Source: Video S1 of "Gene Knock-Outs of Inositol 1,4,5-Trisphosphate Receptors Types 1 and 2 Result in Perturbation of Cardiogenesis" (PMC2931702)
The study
IP3Rs are channels that release calcium from stores inside the cell. The authors study their role in the embryonic heart using knockout mice, cultured mouse heart tissue and drug-treated zebrafish, and ask how they relate to calcineurin, a calcium-dependent phosphatase.

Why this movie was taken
Zebrafish serve as a simple model of heart development. Three live wild-type fish are filmed together in side view, heads to the left. Top: DMSO (solvent control). Middle: cyclosporine A (CsA), a calcineurin inhibitor. Bottom: 2APB, a non-selective inhibitor of IP3Rs that also blocks CRAC calcium channels. The methods give 50 µg/mL CsA or 5 µM 2APB, added between 24 and 33 h after fertilization, with fish collected for analysis at 72 h; the age at filming is not stated separately. The image appears to be plain transmitted light, with no fluorescent marker; dark spots are natural pigment. No clock or scale bar is visible, and the frame interval is not stated.

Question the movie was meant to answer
How do the beating heart and the movement of blood through it compare among the three fish?

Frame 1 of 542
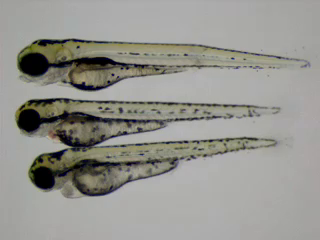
Each larva's heart is a two-chambered pump lying beneath the head, just in front of the yolk. Venous blood normally enters the atrium, passes through the atrioventricular canal into the ventricle, and leaves for the gills and trunk, while endocardial cushions, later valves, keep the flow one-way. In other vertebrate work, calcium activates calcineurin, which sends NFAT to the nucleus to support valve formation. If IP3Rs supply that calcium, 2APB should produce defects like those of CsA, although its block of CRAC channels makes it a loose test. Larvae this small get enough oxygen by diffusion to survive with a failing circulation, so severe heart defects can be seen in live fish.

The control has a long, straight body, a slim heart region tucked under the head and a comparatively slender yolk. The CsA fish is shorter, with haemoglobin-tinted blood concentrated at the front of the yolk, suggesting that blood collects at or near the heart's inflow. The 2APB fish is also shorter, and its pericardial region bulges below the body, pale and without obvious blood, which fits oedema. Both treated fish keep bulkier yolks, so general delay or toxicity may contribute. A single frame cannot show beating or flow.

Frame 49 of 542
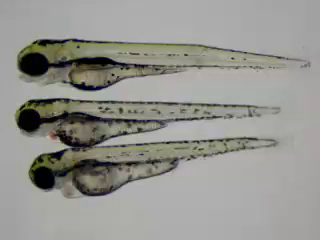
The 2APB heart contracts once in this interval, or swings as it beats. It is rounded at first, then about frames 23–31 its lower end narrows and clears while the part beside the yolk darkens, and by frame 32 it is rounded again. It lies inside the clear pericardial swelling, which supports oedema. No clear haemoglobin tint gathers there, so the chambers may hold few blood cells, or the blood may be held elsewhere.

The CsA heart shifts its blood without clearing it. The haemoglobin-tinted patch starts tall, reaching toward the head, becomes low and dense against the yolk from about frame 23, and is compact by the end. This fits blood passed between two chambers, or between a chamber and its inflow, so my earlier placement at the inflow was too narrow. Weak contraction, or backflow through a poorly formed atrioventricular canal, could each explain why it stays.

The control heart also moves: small changes recur just in front of its yolk while its jaw and trunk hold still, which fits beating. It shows no swelling or pooling, but flow through it is not resolved. The overall tint shift at the end is an imaging effect, not a change in blood. Heart rates cannot be read yet.

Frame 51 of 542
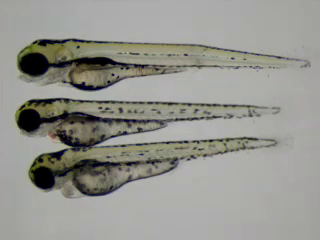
The CsA heart moves some of its blood toward the head over these three frames. The haemoglobin-tinted patch is compact at first and ends taller, with its lower part against the yolk paler. The picture sharpens abruptly at the same step, a video refresh, so the crisper edges elsewhere are not tissue movement and the speed of the shift is not reliable. The tint stays in front of the yolk, which fits poor clearance, but an interval this short cannot separate weak contraction from backflow.

The 2APB heart stays rounded, with no clear change of phase. The sharper view shows a compact body inside a clear, distended pericardial sac, which strengthens the case for oedema. The body has at most a faint warm tint, so it may contain a few blood cells.

The control heart cannot be judged across the refresh. The ear vesicle is now distinct in the control and CsA fish, so CsA has not prevented ear formation, although general delay remains possible.

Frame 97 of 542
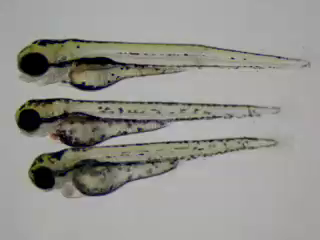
The 2APB heart contracts or swings again, much as it did about 47 frames earlier. The compact body is rounded at the start, its lower end thins from about frame 61 and clears by frames 70–78 while the part beside the yolk darkens, and it is rounded once more by frame 79. Part of that change comes with a video refresh at frame 73, but the thinning begins before it. The heart stays pale throughout within its distended sac, so the oedema looks sustained and few red cells appear to reach it.

The CsA heart region neither clears its blood nor visibly accumulates more. The haemoglobin-tinted patch shifts from a taller, patchy form to a flatter, denser one against the front of the yolk. This supports blood being rocked or only partly exchanged with each contraction, rather than forming a growing pool. Incomplete valve closure or weak muscle could each do this. A motionless clot is less likely given the shape changes.

The control heart again changes slightly in front of its yolk, which fits beating, with no pooling or swelling. An untinted heart region does not itself demonstrate circulation. The blurring of the ears at the end is compression, not tissue change.

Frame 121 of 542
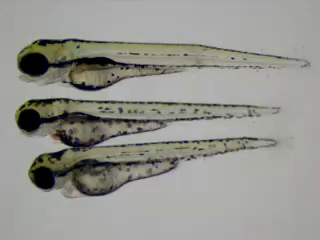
The 2APB heart contracts or swings for the third time, again about 47 frames after the last. The rounded grey body in its distended sac keeps its outline for most of the interval, begins to thin at its lower end from about frame 107, and by the end is narrower and angular, with more clear fluid around it. The pigment cells and yolk edge nearby hold steady and sharp over that last step, so compression is an unlikely cause, and the regular spacing favours a heartbeat over drift. This fits a chamber emptying or the heart swinging within the oedema fluid. Little haemoglobin tint appears in either shape, so this heart may move while pumping few red cells.

The CsA heart region again changes its blood content without clearing it: the tinted patch goes from compact to paler and slanted, reaching toward the head, then broad and dense against the yolk. That recovery favours repeated filling over a static clot, but backflow and weak ejection remain indistinguishable.

The control heart shows a small local change, with no swelling or pooling. Its rhythm cannot be followed.

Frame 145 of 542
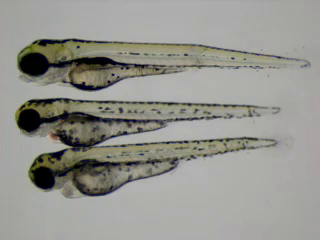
The 2APB heart returns to its earlier form, which strengthens the case that it beats. The grey body is angular at first, then becomes rounder and sits lower in the distended sac from about frame 126, before the picture sharpens at the end, so compression alone is an unlikely cause. A chamber refilling after contraction would do this, as would a heart swinging back within the oedema fluid. It stays nearly untinted even when rounded, so whatever fills it probably carries few red cells.

In the CsA fish, the haemoglobin-tinted blood lies broad, low and dense against the front of the yolk for nearly the whole interval, then ends in a smaller, more upright pocket. Blood held in the yolk-side chamber or inflow, and then drawn toward the head, would do this. The tint does not clear, so the heart probably moves blood poorly onward, though whether the fault is valve leakage or weak muscle remains open.

The control heart changes slightly in front of its yolk, with no pooling or swelling. None of the three hearts appears fully arrested, but rates and flow direction cannot be read.

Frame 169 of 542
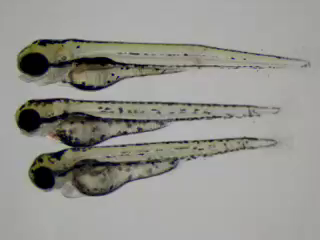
The CsA heart region again rearranges its blood without clearing it. The haemoglobin-tinted patch begins compact and dense, becomes taller and patchier toward the head, then slants and finally lies paler against the yolk. The first changes come before the picture degrades, so they probably reflect blood shifting between the heart and its inflow, or between chambers. The final paling coincides with a compression change and cannot be read as emptying. Backflow and weak ejection both remain possible.

In the 2APB fish, the grey body in the distended sac keeps its shape at first, then from about frame 163 its lower end thins and pales into the surrounding fluid while nearby pigment is still sharp. A chamber emptying or changing its angle as the heart moves could do this, and it is the fourth such change at nearly equal spacing, which supports beating. No tinted blood enters it visibly, and the oedema persists.

The control heart moves slightly in front of its yolk, with no pooling or swelling. The ear fading in the CsA fish is compression, not tissue loss.

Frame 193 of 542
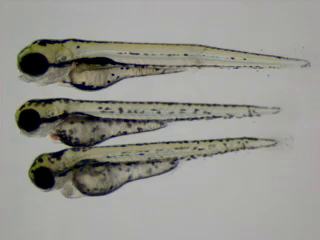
The CsA heart region regains a dense pocket of blood, so the red cells there stay fluid enough to be moved and regathered rather than lying as a fixed clot. The haemoglobin-tinted patch is pale and slanted early, then becomes more compact and denser against the yolk, mostly after the picture has sharpened. A chamber refilling after a contraction would do this, as would blood slipping back through a leaky atrioventricular canal. The movie still does not separate poor valves from weak muscle.

In the 2APB fish, the grey heart goes from narrow and angular to rounder inside its distended sac, completing the change that began before the last picture degraded. Its lower end fills out in two steps, about frames 172 and 181, the second well after the refresh, so this is probably real refilling or swinging back. At most a faint warm tint appears, so few red cells probably enter.

The control heart again moves slightly, with no pooling or oedema.

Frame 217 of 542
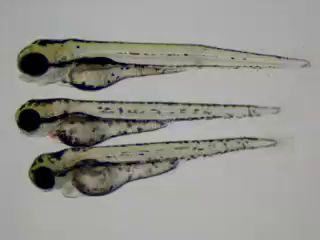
The 2APB heart contracts or swings again within its distended sac, about 46 frames after the previous time. The grey body is distinct and rounded at first, then from about frame 209 its lower end becomes paler and harder to separate from the pericardial fluid while the neighbouring pigment cells are still sharp. A chamber emptying or turning would do this, and the regular recurrence supports a heartbeat. No haemoglobin-tinted blood appears as it pales, and the oedema does not subside.

In the CsA fish, the blood starts as a compact pocket against the yolk, then becomes more irregular and extends toward the head before the picture degrades. This fits blood shifting between chambers or across the heart's inflow without leaving the region. Its brighter, patchier look at the end coincides with a compression change, so it does not show refilling.

The control heart shows small local movement, with no pooling or swelling. Valve leakage and weak contraction remain equally possible in the CsA fish.

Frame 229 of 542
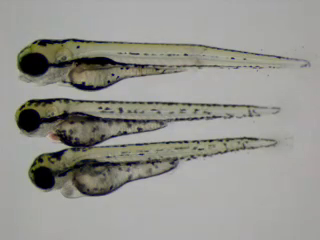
The CsA heart region regathers its blood, this time while the picture stays sharp, so the shift is probably real movement of red cells. Just after the video refresh, the haemoglobin-tinted patch is taller and paler along the front of the yolk; ten frames later it is denser, flatter and lower. Blood refilling a chamber or sliding back from its neighbour would do this, which again argues against a fixed clot. Because the tint never leaves the region, onward pumping still looks poor, but leaky valves and weak muscle cannot be told apart.

The 2APB heart recovers from its contracted form. As the picture sharpens it is small with a darker centre, and by the end it is broader and more evenly grey, consistent with filling or swinging back; that second step comes in sharp frames. It remains nearly free of haemoglobin tint inside the distended sac.

The control heart changes slightly in front of its yolk, with no pooling or oedema.

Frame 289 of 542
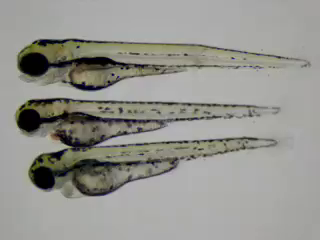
The CsA heart again rearranges its blood without emptying. The haemoglobin-tinted patch stays broad and low at first, becomes more compact, then reaches up toward the head in a taller, patchier form about frames 265–282, and finally lies broad and low again. Both the upward shift and the start of the return happen while the ear and pigment cells remain sharp, so red cells probably did move between chambers or across the inflow. Blood that cycles between the same few shapes fits a heart that contracts but has little net output, though how much blood escapes with each beat cannot be seen, and leaky valves and weak muscle both remain possible.

In the 2APB fish, the grey heart goes from rounded to narrower and more angular at about frame 255, then is rounded again by about frame 274, so it completes a contraction and refilling, or a swing and return. It gains no clear haemoglobin tint, and the sac stays distended.

The control heart moves slightly in front of its yolk, with no pooling or oedema, but without a rhythm that can be followed.

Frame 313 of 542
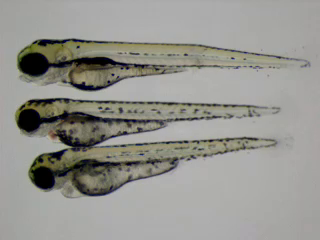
The CsA heart still holds its red cells and rearranges them. The haemoglobin-tinted patch stays low, flat and dense at the front of the yolk through most of the interval, then ends narrower and taller, with paler parts within it. Blood shifting between a contracting and a filling chamber would do this, and the tint again stays in the heart region, so net output still looks poor. The movie does not show whether leaky valves or weak muscle are at fault.

The 2APB heart is broad, then becomes smaller with a darker centre and more clear fluid around it. This fits a chamber tightening as it empties, or a turn of the heart within the oedema. It shows no clear blood tint. Both changes begin at about frame 311, just before the video refreshes, so they are not made by the refresh, but their speed cannot be read.

The control heart shows a small change in front of its yolk, with neither pooling nor oedema.

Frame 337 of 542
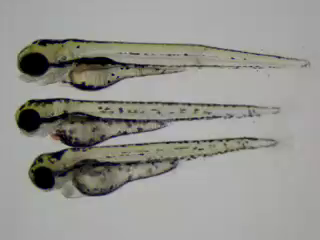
The CsA heart shifts its red cells back toward the yolk while keeping them in the heart region. The haemoglobin-tinted patch starts upright and partly pale, slants mid-interval while the ear and pigment cells are still sharp, and ends broad, low and dense. The early part is probably real blood movement, as one chamber fills while its neighbour empties or as blood slips back. The final flattening coincides with lost picture detail and is less secure. A faint warm streak along the upper front edge of the yolk may be blood in the veins feeding the heart, but it is too indistinct to show congestion.

In the 2APB fish, the heart goes from compact with a darker centre to slightly broader and more evenly grey, which fits relaxation or rotation. It gains no clear blood tint, and the pericardial oedema persists.

The control heart again moves slightly in front of its yolk, with no pooling or oedema.

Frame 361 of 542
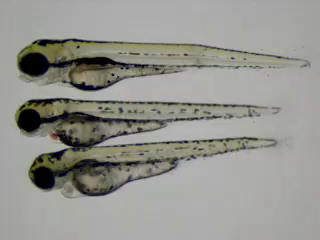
The CsA heart draws its red cells into a smaller pocket late in the interval but does not clear them. The haemoglobin-tinted patch stays broad, low and dense at first, then ends narrower and more upright against the front of the yolk, while nearby pigment cells stay sharp. A contracting chamber could do this by pushing blood into its neighbour or back toward the inflow. The broad shape persisted after the last note, so that flattening was probably more real than I allowed. How much blood moves onward is still unseen, and valve leakage and weak muscle both remain possible.

The 2APB heart stays rounded and fairly broad, then ends smaller and more angular with a darker centre and more clear fluid around it. Emptying or rotation within the distended sac fits, and the outward bulge of the sac itself remains. No clear blood tint appears, so few red cells probably pass through.

The control heart shows a small local change, with no pooling or oedema.

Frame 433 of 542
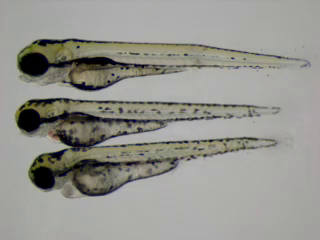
The 2APB heart passes between its small and broad forms more than once in this interval, which supports repeated contraction better than a single shift in position. The grey body starts compact with a darker centre, becomes broader and more evenly grey, is compact again at about frame 404, some 46 frames after the last time, then ends broad. A chamber emptying and refilling would do this, although rocking within the pericardial fluid could contribute. It shows no clear haemoglobin tint even when broad, so movement alone does not mean it is carrying many red cells. The oedema remains.

The CsA heart moves its blood toward the head twice. The haemoglobin-tinted patch is taller and reaches toward the head about frames 367–384, lies low and dense against the yolk from 385 to 412, then climbs in steps to a taller, slanted patch with a paler lower part. Red cells probably pass to a neighbouring chamber or the inflow and back, but the tint never clears, so net output still looks poor. Leaky valves and weak muscle both remain possible.

The control heart again moves slightly, with no pooling or oedema.

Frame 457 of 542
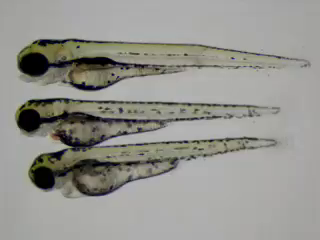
The CsA heart gathers its red cells back against the yolk at the end of the interval, again without clearing them. The haemoglobin-tinted patch stays tall and slanted, with a pale lower part, for most of the interval, then ends low, flat and dense. Blood refilling one chamber, or slipping back from its neighbour, would do this. The ear fades at the same step, so compression may exaggerate the density, but the low, flat form has also appeared in sharp frames. Leaky valves and weak muscle both remain possible.

The 2APB heart keeps its broad, evenly grey form until about frame 451, then its lower end pales within the distended sac. The paling starts while the picture is still sharp and comes about 47 frames after the last contraction, so it is probably the next one, although it is shallower than before. It still shows no clear blood tint.

The long steady stretch does not show that either heart paused, since sparse samples can catch similar phases of successive beats. The control shows no pooling or oedema, and its heart region changes only faintly.

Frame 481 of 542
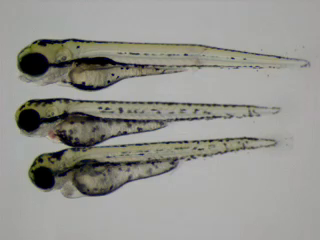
The CsA heart moves its red cells upward toward the head once more while keeping them in the heart region. The haemoglobin-tinted patch is low and flat against the yolk at first, draws into a smaller dense pocket, then ends taller, with a paler area below it. The ear and pigment cells are already sharp before that last step, so blood probably did shift into a neighbouring chamber or back toward the inflow. Retained yet mobile blood still fits poor net output, with leaky valves or weak muscle equally possible.

The 2APB heart fills out again. Its lower end is still partly thinned just after the picture sharpens at about frame 460, and is rounded and evenly grey from about 469, so the recovery is gradual and not only a return of picture detail. The heart shows no clear blood tint even when broad, so it probably contains few red cells, and the pericardial oedema persists.

The control heart changes only faintly, with no pooling or oedema.

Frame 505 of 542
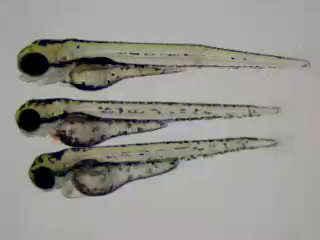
The CsA heart passes its retained red cells back down toward the yolk, in a graded shift rather than a single jump. The haemoglobin-tinted patch is densest in its upper part at first; its paler lower part then fills in while the ear and pigment cells are still sharp, so blood probably did move between chambers or back toward the inflow. The final low, slanted form follows the same direction, but its brighter tint comes with lost picture detail. Leaky valves and weak muscle remain equally possible. The faint warm streak on the upper yolk, which I earlier suggested might be venous blood, shows again only in the degraded picture and is probably compression.

The 2APB heart stays rounded and grey until about frame 497, then its lower end pales slightly within its distended sac. The paling starts in sharp frames, about 46 frames after the last one, so contraction or swinging is the likelier cause, though the change is shallow and the final frame adds little. No clear blood tint appears.

The control heart again moves slightly, with no pooling or oedema.

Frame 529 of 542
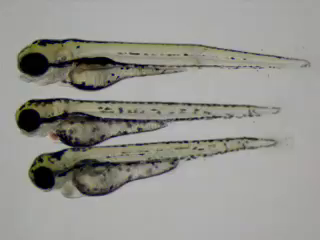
The CsA heart still holds a pocket of red cells that it does not clear. The haemoglobin-tinted patch goes from broad and slanted to low and dense against the yolk and keeps that form for most of the interval, then ends narrower, with less tint in its lower part. The first step comes as picture detail returns, so the slanted, brighter form in my last note was probably exaggerated by compression, and the last comes with a refresh. Retained blood that has shifted repeatedly across the movie fits a beating heart with poor net output, but leaky valves and weak muscle remain unseparated.

The 2APB heart fills out to a rounded grey body. Its lower end is still slightly thinned once the picture is sharp, and is full from about frame 515, consistent with refilling or swinging back after a shallow contraction. It holds little visible blood, and the oedema persists, so the two treated fish do not show identical defects: blood is retained in one and scarce in the other.

The control heart moves slightly, with no pooling or oedema.

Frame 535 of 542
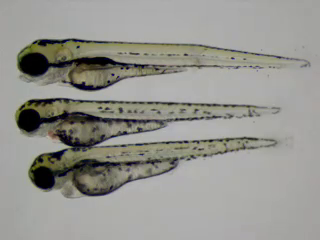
The CsA heart shifts its retained red cells upward, toward the head, one last time. The haemoglobin-tinted patch is compact and dense against the yolk at first, then becomes slanted and densest in its upper part, with a paler lower end. Blood passing into a neighbouring chamber or back toward the inflow would do this. The new form appears as the picture sharpens, so the shape is credible but its speed is not. Blood that stays mobile without clearing still fits poor net output, with leaky valves and weak muscle unseparated.

The 2APB heart does not contract visibly here. It stays in its broad, rounded form, with its lower end as full at the end as at the start, and its crisper outline comes from the sharpening picture. It gains no clear blood tint inside the distended sac.

The control shows no pooling or oedema, and its heart cannot be judged across the refresh. With one fish per treatment, my last note's contrast between the drugs could partly reflect individual variation or severity.

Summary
The larval heart takes in venous blood at the atrium and ejects it from the ventricle, with cushions and later valves keeping flow one-way. Calcineurin–NFAT signalling supports valve formation, including in zebrafish (PMC8794269), and IP3Rs may supply the calcium that activates it. The frame interval is unknown, so times are frame numbers; the picture of the hearts is renewed only about every nine frames.

All three hearts move. In the CsA fish, haemoglobin-tinted blood stays in front of the yolk throughout and swings between a pocket toward the head (about frames 1–22, 265–282, 311–328, 367–384, 432–440 and 534) and one against the yolk (23–40, 79–97, 191–208, 339–357, 385–412 and 505–528). One gains tint as the other loses it, and the swing recurs about every 54 frames. The 2APB heart lies in a distended, clear pericardial sac with little visible blood. Its lower end thins and refills about every 48 frames (from 23, 70, 117, 163, 209, 255, 311, 358, 404, 451 and 497), more weakly in the last two. The control heart changes slightly but repeatedly in front of its yolk while jaw and trunk hold still; it shows no pooling or oedema, and no rhythm can be followed.

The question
The movie answers partly. The CsA heart beats rhythmically but retains blood that rocks to and fro. The 2APB heart moves rhythmically inside an oedematous sac with few red cells, although rocking in the fluid could contribute. The control heart probably beats, without abnormal signs. Poor circulation in both treated fish is likely and fits a shared IP3R–calcineurin pathway, but does not prove one. The two defects differ, and 2APB also acts on CRAC channels, SERCA pumps and some TRP channels (PMC7767506). In other work, less CsA (5–15 mg/L) gave shorter bodies, slower hearts and blood stasis, with delayed yolk absorption at the higher doses, and was linked to Wnt signalling and oxidative stress (PMC8633111), so toxicity is possible. The 48- and 54-frame rhythms may be slow beats or faster beats sampled too sparsely, so they are not heart rates. Flow direction and vessel flow are not seen, and leaky valves cannot be told from weak muscle. Some backflow is normal before valves form (PMC2773122), so delay could also contribute. There is one fish per condition.

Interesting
First, blood is retained in the CsA heart but scarce in the 2APB heart, although both keep a regular rhythm. The drugs may damage different steps, or 2APB may reduce red cells or trap them elsewhere. I am confident of the difference between these two fish, but not of its cause. Red-cell and endothelial reporters, filmed at high speed over a dose series, would test this.

Second, pigment cells are scattered over the yolk flank in both treated fish, whereas the control's yolk pigment lies mostly along its upper and lower edges. Melanophore migration may be delayed or disturbed. The pattern is clear, its meaning uncertain. Stage-matched controls and tracking of labelled melanophores could separate general delay from a direct effect.

Third, the 2APB fish lacks a distinct ear vesicle even when those of the other two are sharp (frames 145, 433 and 535). Its ear may be small or malformed, but tilt or focus could hide it, so confidence is low. Imaging the ears from several angles, then testing whether IP3R loss reproduces any defect, would settle this.

